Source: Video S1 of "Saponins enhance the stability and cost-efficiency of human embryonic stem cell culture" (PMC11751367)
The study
The authors grow H9 human embryonic stem cells in E6bS, an E6-based medium with quillaja bark saponins intended to stand in for TGF-β and with a reduced dose of bFGF, and test growth, pluripotency markers, gene expression and the capacity to differentiate into organoids.

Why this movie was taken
It belongs to the test of differentiation towards the mesodermal lineage. H9 cells cultured in E6bS were aggregated (5,000 cells per well), embedded in a Matrigel droplet, and put through a heart-forming organoid protocol: CHIR on day 0, IWP2 from day 3, B-27 with insulin from day 7, ending by day 10. The clip appears to be transmitted-light imaging of one whole organoid, with no fluorescent marker and a single panel. The paper does not name the parts of the organoid visible here. The day of filming is not given with the video (the text mentions observations on day 7). No clock or scale bar is visible; frame interval and playback speed are not stated. About half the frames are duplicates.

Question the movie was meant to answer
How does the live organoid behave over the recording, does any part of it change shape or position, and if so where and with what timing?

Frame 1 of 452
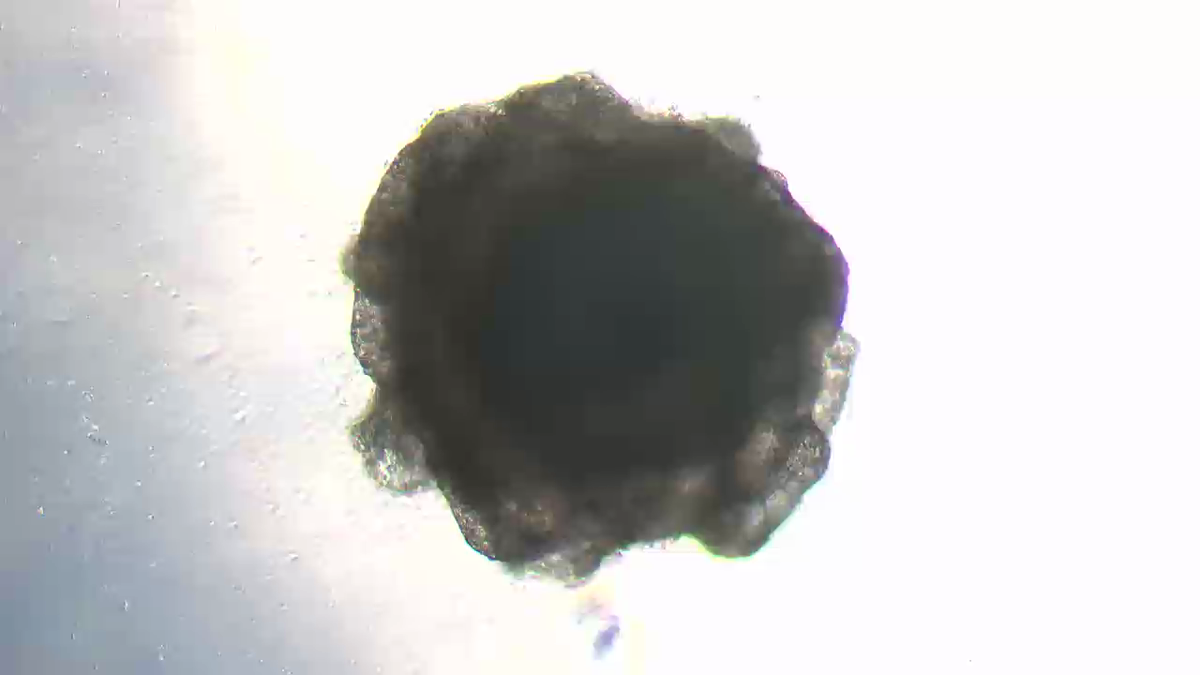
This organoid is a ball of tissue grown from about 5,000 human embryonic stem cells and held in Matrigel. CHIR activates Wnt signalling and pushes such cells toward mesoderm; IWP2 then blocks Wnt secretion, which in other cultures steers mesoderm toward cardiac progenitors, and insulin is restored once they are committed. If cardiomyocytes form, they assemble sarcomeres, and calcium released on each action potential makes them shorten. Gap junctions spread the excitation, so a connected patch twitches as a unit and drags neighbouring non-muscle tissue along. The movie therefore tests whether cells kept in E6bS still yield working muscle: recurrent local shortening and relaxation would support that, whereas slow drift or whole-body displacement would not.

At this moment the organoid is a compact, multilayered mass, with a core thick enough to block nearly all the light. Its rim has grown unevenly into rounded lobes, thin enough to transmit light; those on the lower right look partly hollow, perhaps epithelial or endothelial-like cysts, though without markers their identity is a guess. Small particles scattered in the surroundings may be shed cells, debris or gel texture. One still image cannot show contraction, so the lobes' present outlines serve as the reference for any movement.

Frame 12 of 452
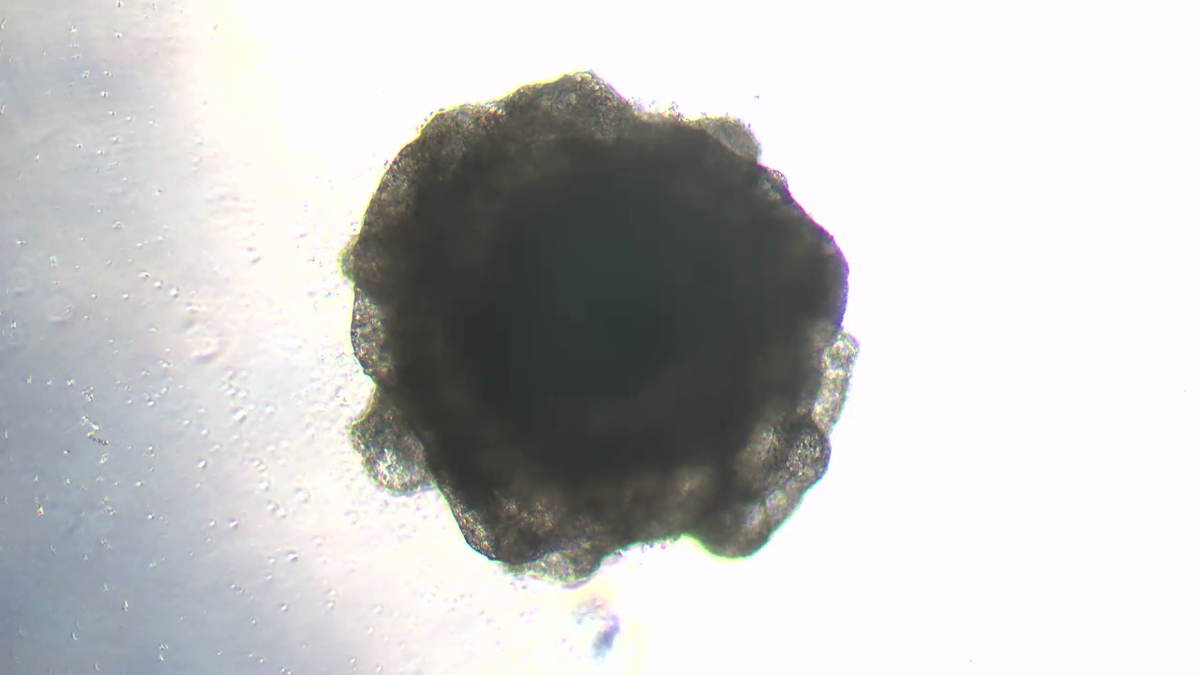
The organoid is mechanically quiet over this short interval. Its lobes, the clefts between them and the edge of the dense core keep the same outline throughout, and the particles around it hold their places, so neither the tissue nor its surroundings are being pulled or carried along. The crisper grain in the rim is the video compression settling, not cells changing.

This stillness does not count against muscle. Cardiomyocytes relax between action potentials as calcium is pumped back into stores and out of the cell, and young human heart tissue in other cultures often pauses for a second or more between beats. The organoid could be in such a pause, or it could lack contracting cells; without a known frame interval, these few frames cannot separate the two. The still particles do give a useful control: if a lobe later moves while they stay put, the movement comes from the tissue and not from the stage.

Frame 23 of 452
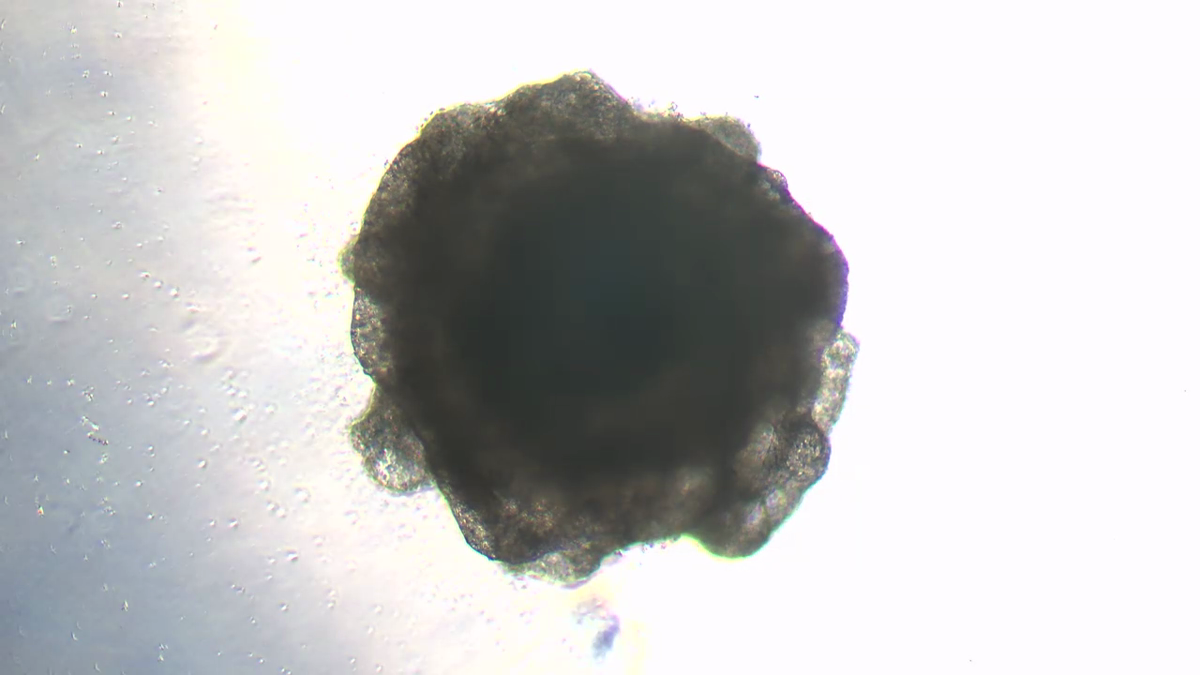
The organoid contracts and begins to relax: its whole rim twitches once between frames 12 and 23. The tissue starts moving at about frame 13, reaches its furthest point at about frames 16 to 18, and has recovered only about half of the way by frame 23. The excursion is tiny, about 1 pixel on a body nearly 500 pixels across (0.2% of its diameter), which is why the outline looks still by eye. The surrounding particles do not move, so neither the stage nor the medium carries the tissue.

A pull of three or four frames followed by a slower recoil is the time course of a muscle twitch, and coupled cardiomyocytes are its most likely source, though nothing here marks the cell type. The left-hand lobes slide toward the shoulder above them first. The right-hand rim is nudged slightly the opposite way, then swings strongly about two frames later. That order suggests early-activated tissue stretches the far side before it shortens in turn, although slow mechanical transmission could also delay it. Even the particles nearest the rim stay put, so they probably lie on the dish floor or are poorly attached to the tissue.

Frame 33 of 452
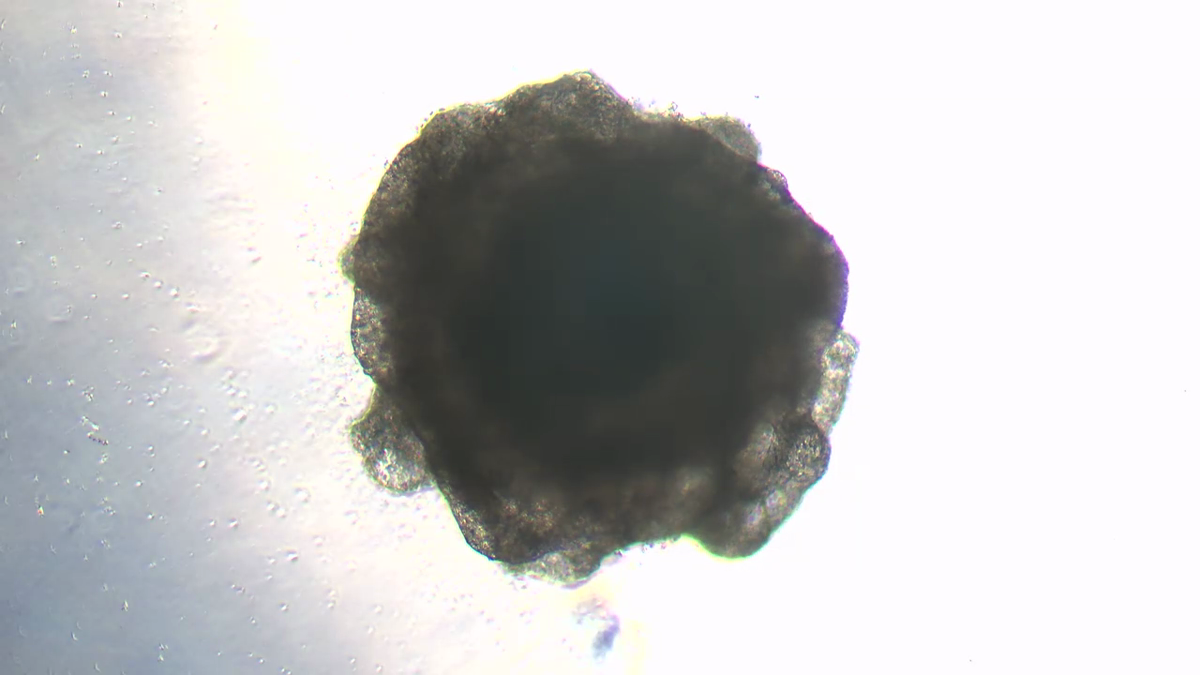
The organoid finishes relaxing from its twitch and settles back to its resting shape. The hollow-looking lobes on the lower right, the left-hand lobes and the tissue joining them creep back over these frames, with nearly all the remaining displacement gone by frame 33. No second twitch begins. The faint flicker over the opaque core is compression noise.

The return is much slower than the pull: the rim moved out in three or four frames but needs more than ten to come back. Muscle commonly relaxes more slowly than it shortens, because calcium must be pumped out of the cytoplasm before cross-bridges let go. The viscous drag of the thick, passive tissue around the muscle probably slows the recoil further. The near-complete return means the deformation was elastic, not remodelling, and that the following stillness is a relaxed phase rather than a lack of working muscle.

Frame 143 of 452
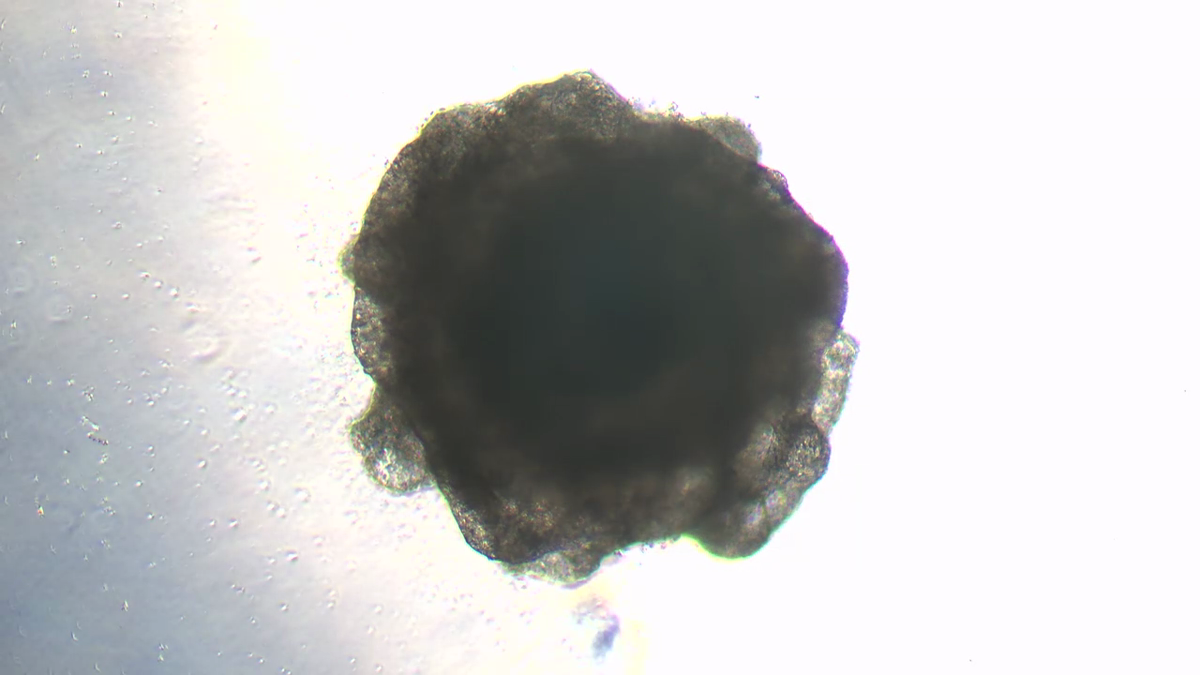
The organoid beats: two more whole-rim twitches fall within this stretch, peaking at about frames 60 and 102, and frame 143 catches a further one on its way up. On the left-hand rim the upstrokes come 42 to 44 frames apart, a regular rhythm. Between them the lobes, the clefts at their bases and the edge of the dense core return to the same outlines, so isolated frames can look motionless.

Each beat follows the same order. The left-hand lobes slide toward the shoulder above them first, and the top and right-hand rim follow about two frames later, after being displaced slightly the other way. At frame 143 the left-hand lobes are already about halfway through their stroke, while the right-hand rim is still in that opposite movement. The silhouette shrinks by about 0.1% at each beat, as expected if tissue is really shortening rather than being jolted. The particles do not move. A pacemaker region firing regularly and exciting muscle through gap junctions would explain the repetition, but calcium or voltage was not recorded. The medium grows very slightly dimmer, an illumination drift without tissue change.

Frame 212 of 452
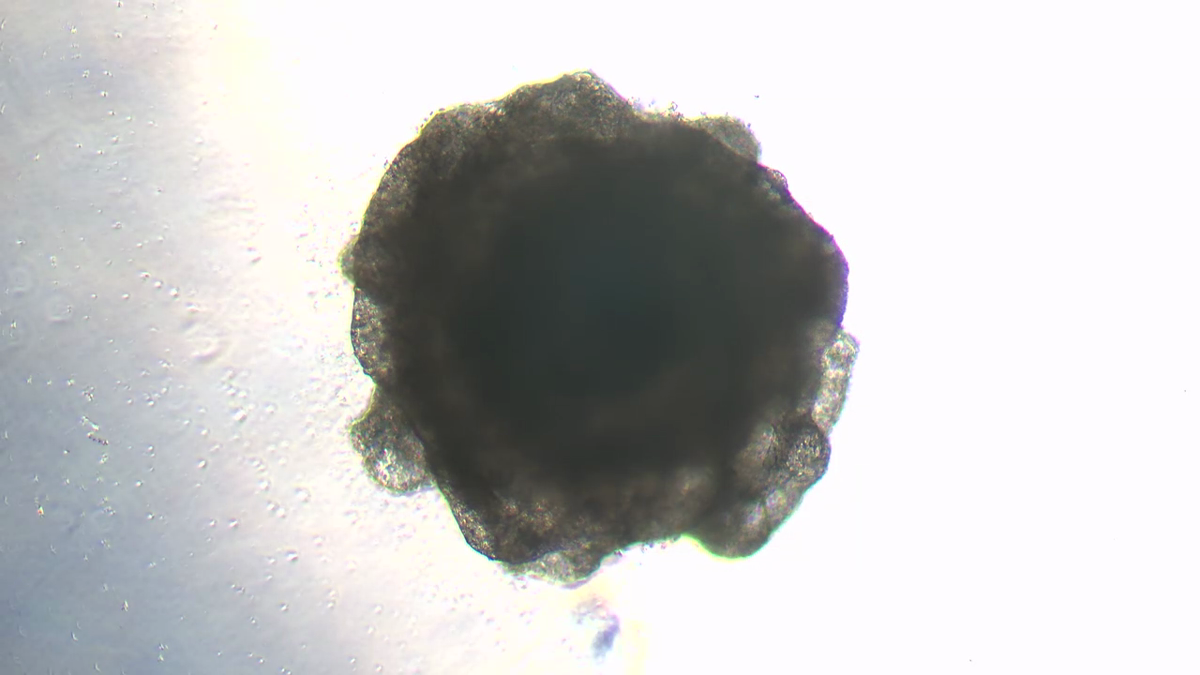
The organoid completes the beat already under way at frame 143, then fires the next one early. That second twitch starts on the left-hand rim about 36 frames after the previous one, instead of the usual 42 to 44. By frame 212 the lobes are back in their resting shape, including the lower-left lobe and its cleft.

The early beat also has a different form. The left-hand rim swings about a quarter further and relaxes sooner, staying past half its stroke for about four frames rather than the usual six or seven. The top of the organoid moves only a little over half as far as before. The right-hand rim still follows about two and a half frames later with a normal stroke. If only the clock had run faster, the same muscle should have contracted in the same pattern, so a changed pattern suggests that excitation started elsewhere or spread through tissue that had not fully recovered. Both are guesses, and frames dropped by the recording could shorten the interval, though loss of frames would not easily explain why the left stroke grew while the top one shrank. The immobile particles rule out a knock to the stage.

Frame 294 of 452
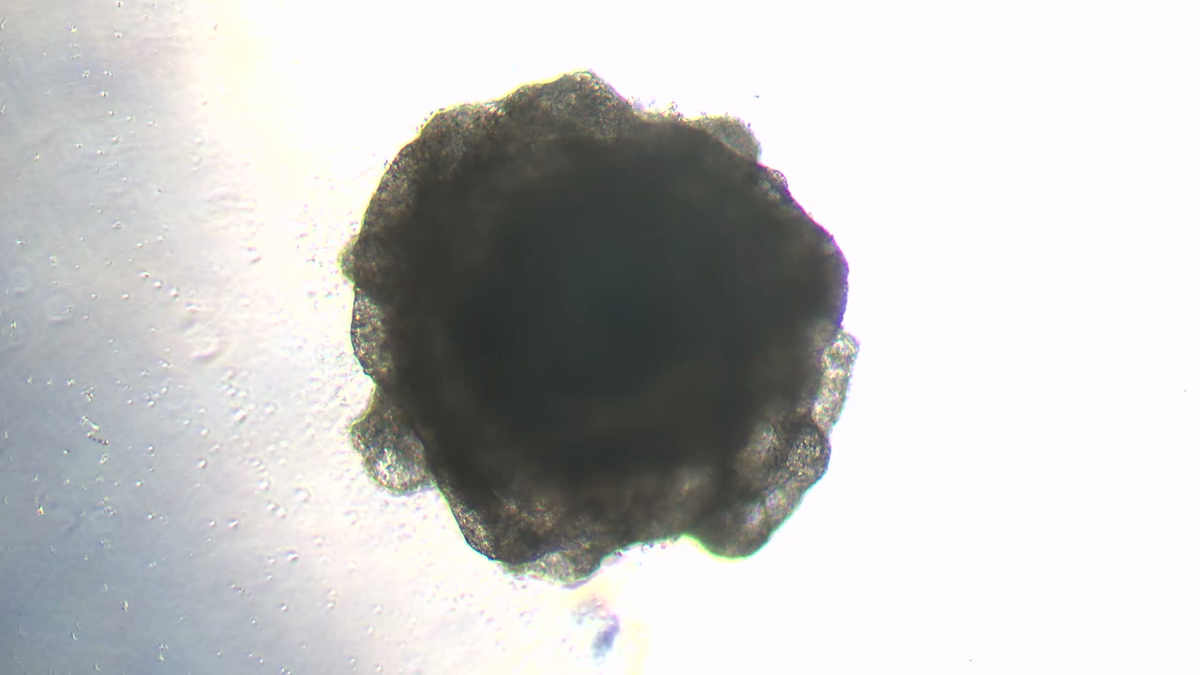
The organoid returns to its usual rhythm and pattern after the early beat, with two whole-rim twitches peaking at about frames 225 and 270. The left-hand lobes again move first toward the shoulder above them, and the top and right-hand rim follow about two frames later. The lower-left lobe and the thin lobe above it are displaced by about 1 pixel and recoil, and by frame 294 the tissue is at rest.

The interval after the early beat is about 42 frames and the next about 45, so the rhythm resumes at roughly its normal spacing without a long compensating pause. If an extra focus had fired between two ticks of an undisturbed pacemaker, the next beat should have kept its original schedule and arrived late. Its absence suggests that the pacemaker itself fired early or was reset by the early excitation. One such event cannot decide between them. Because the translucent lobes move with the rim, they are mechanically joined to the beating tissue, but they may be passive passengers rather than muscle.

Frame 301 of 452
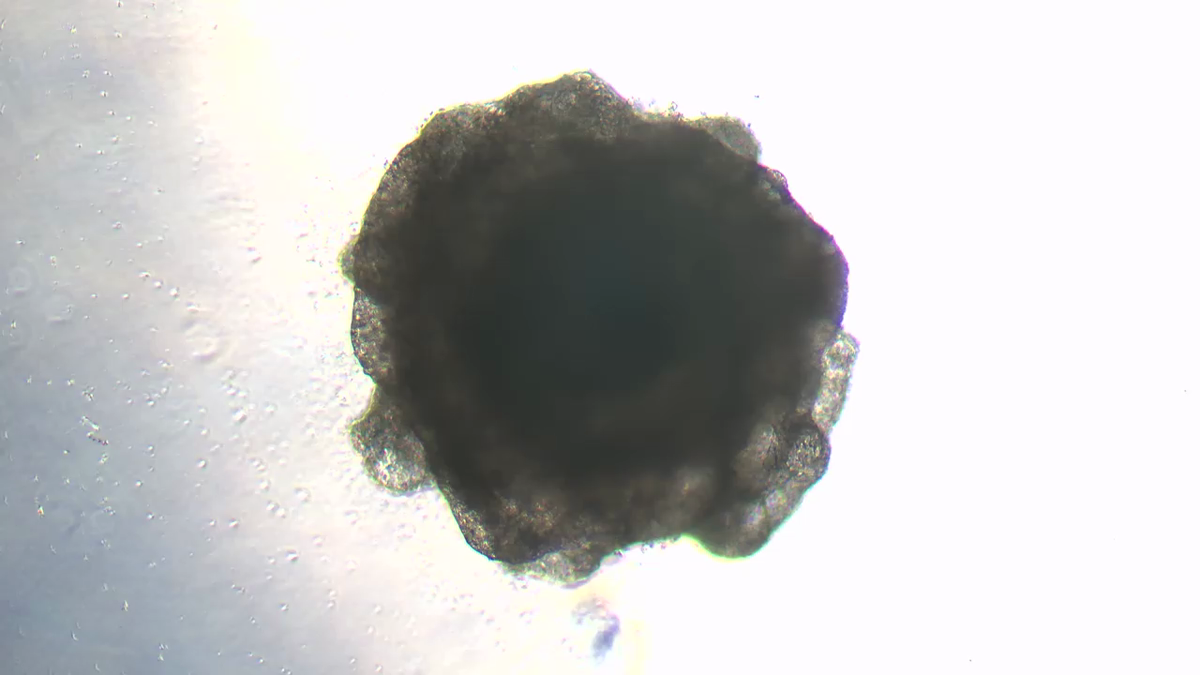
The organoid is relaxed between beats over these few frames. Its left-hand bulges and the cleft between them, and the lower-right lobes against the core, keep their outlines, and no upstroke begins. The slight softening of fine grain at frame 301 affects tissue and empty medium alike, so it is a compression refresh rather than a change in the cells.

The last twitch peaked about 24 to 31 frames earlier, so these frames fall in the quiet last part of a cycle of roughly 43 frames, after the recoil has run out. Stillness here is what a slow, regular pacemaker predicts: relaxed muscle with calcium stored away, waiting for the next spontaneous depolarisation. It is therefore no evidence against working muscle. The particles beside the left rim also keep their spacing, which only confirms a steady stage, since they did not respond to the earlier beats either.

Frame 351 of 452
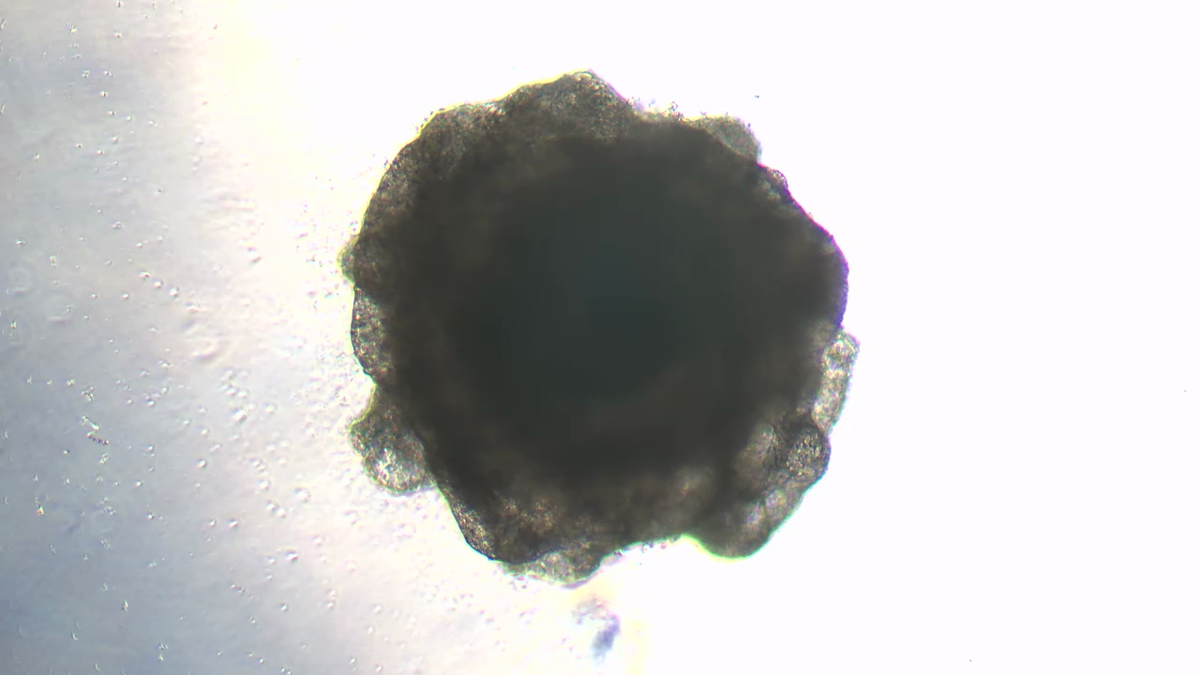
The organoid beats once more in this stretch, with its rim furthest displaced at about frame 312, and the next beat is just beginning at frame 351. The right-hand rim takes part fully. The thin translucent lobe, the darker rounded lobe below it and the core edge beside them are drawn about 1 pixel along the rim and inward, among the larger excursions on the organoid, then return over some twenty frames.

This side moves about two frames after the left-hand lobes and is first pushed slightly the opposite way. A passive flap dragged by distant muscle would probably be pulled in one direction from the start; the reversal fits better with late-activated muscle near the right-hand rim being stretched before it shortens. The lobes themselves may still be a passive covering. In heart-forming organoids made from other stem-cell lines, a compact myocardial layer lies beneath a looser outer layer (PMC8192303), and that arrangement could make thin lobes ride on hidden muscle. The cells are not identified here. The rhythm, with an interval of about 42 frames from the previous beat, is unchanged.

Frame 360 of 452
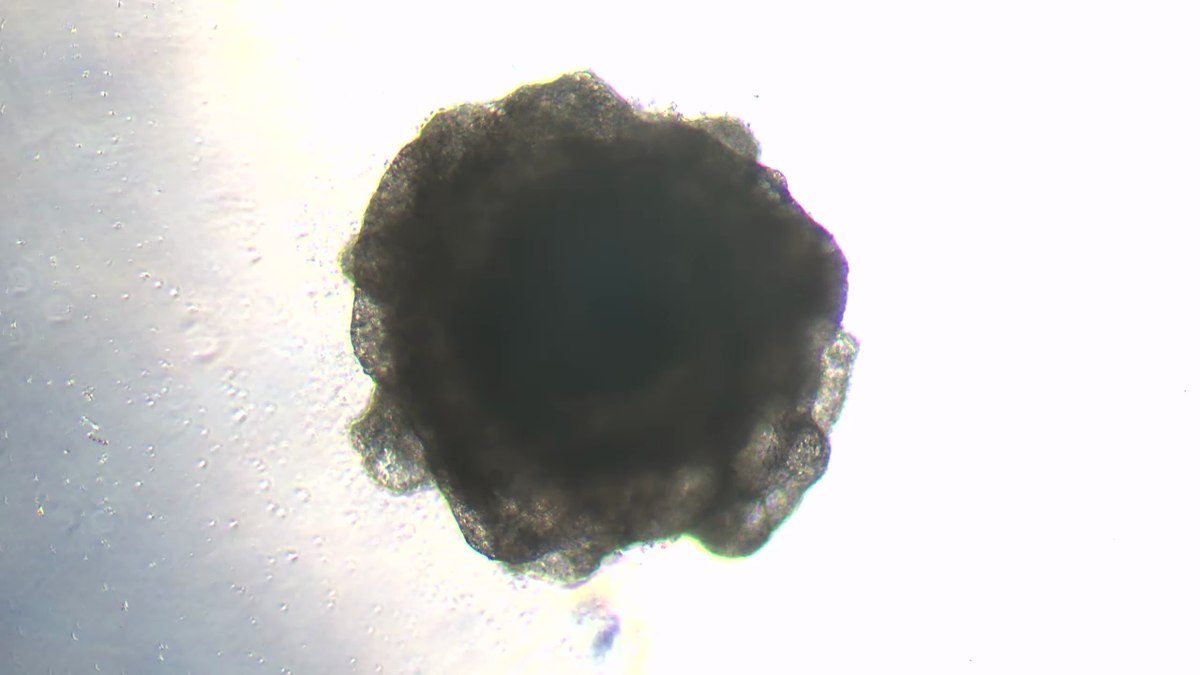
The organoid goes through one whole contraction and the first part of its relaxation between frames 351 and 360. The left-hand rim pulls first, passing half of its stroke at about frame 352 and peaking near 355. The right-hand rim passes half of its own at about 354 and peaks near 357. By frame 360 the right-hand side has recovered only about half of the way, so this frame shows relaxing rather than resting tissue.

Followed frame by frame, the thin right-hand lobe and the darker lobe below it first shift slightly away as the left side pulls, then swing back past their resting place by about 1.2 pixels. The displacement is small against the lobes' size, so their outline and junction look unchanged by eye. The lag of about two and a half frames across the organoid is what a spreading excitation could produce. It does not prove a left-sided pacemaker, since in sheets of human cardiomyocytes the order in which regions begin to contract need not follow the order of electrical excitation (PMC7511828).

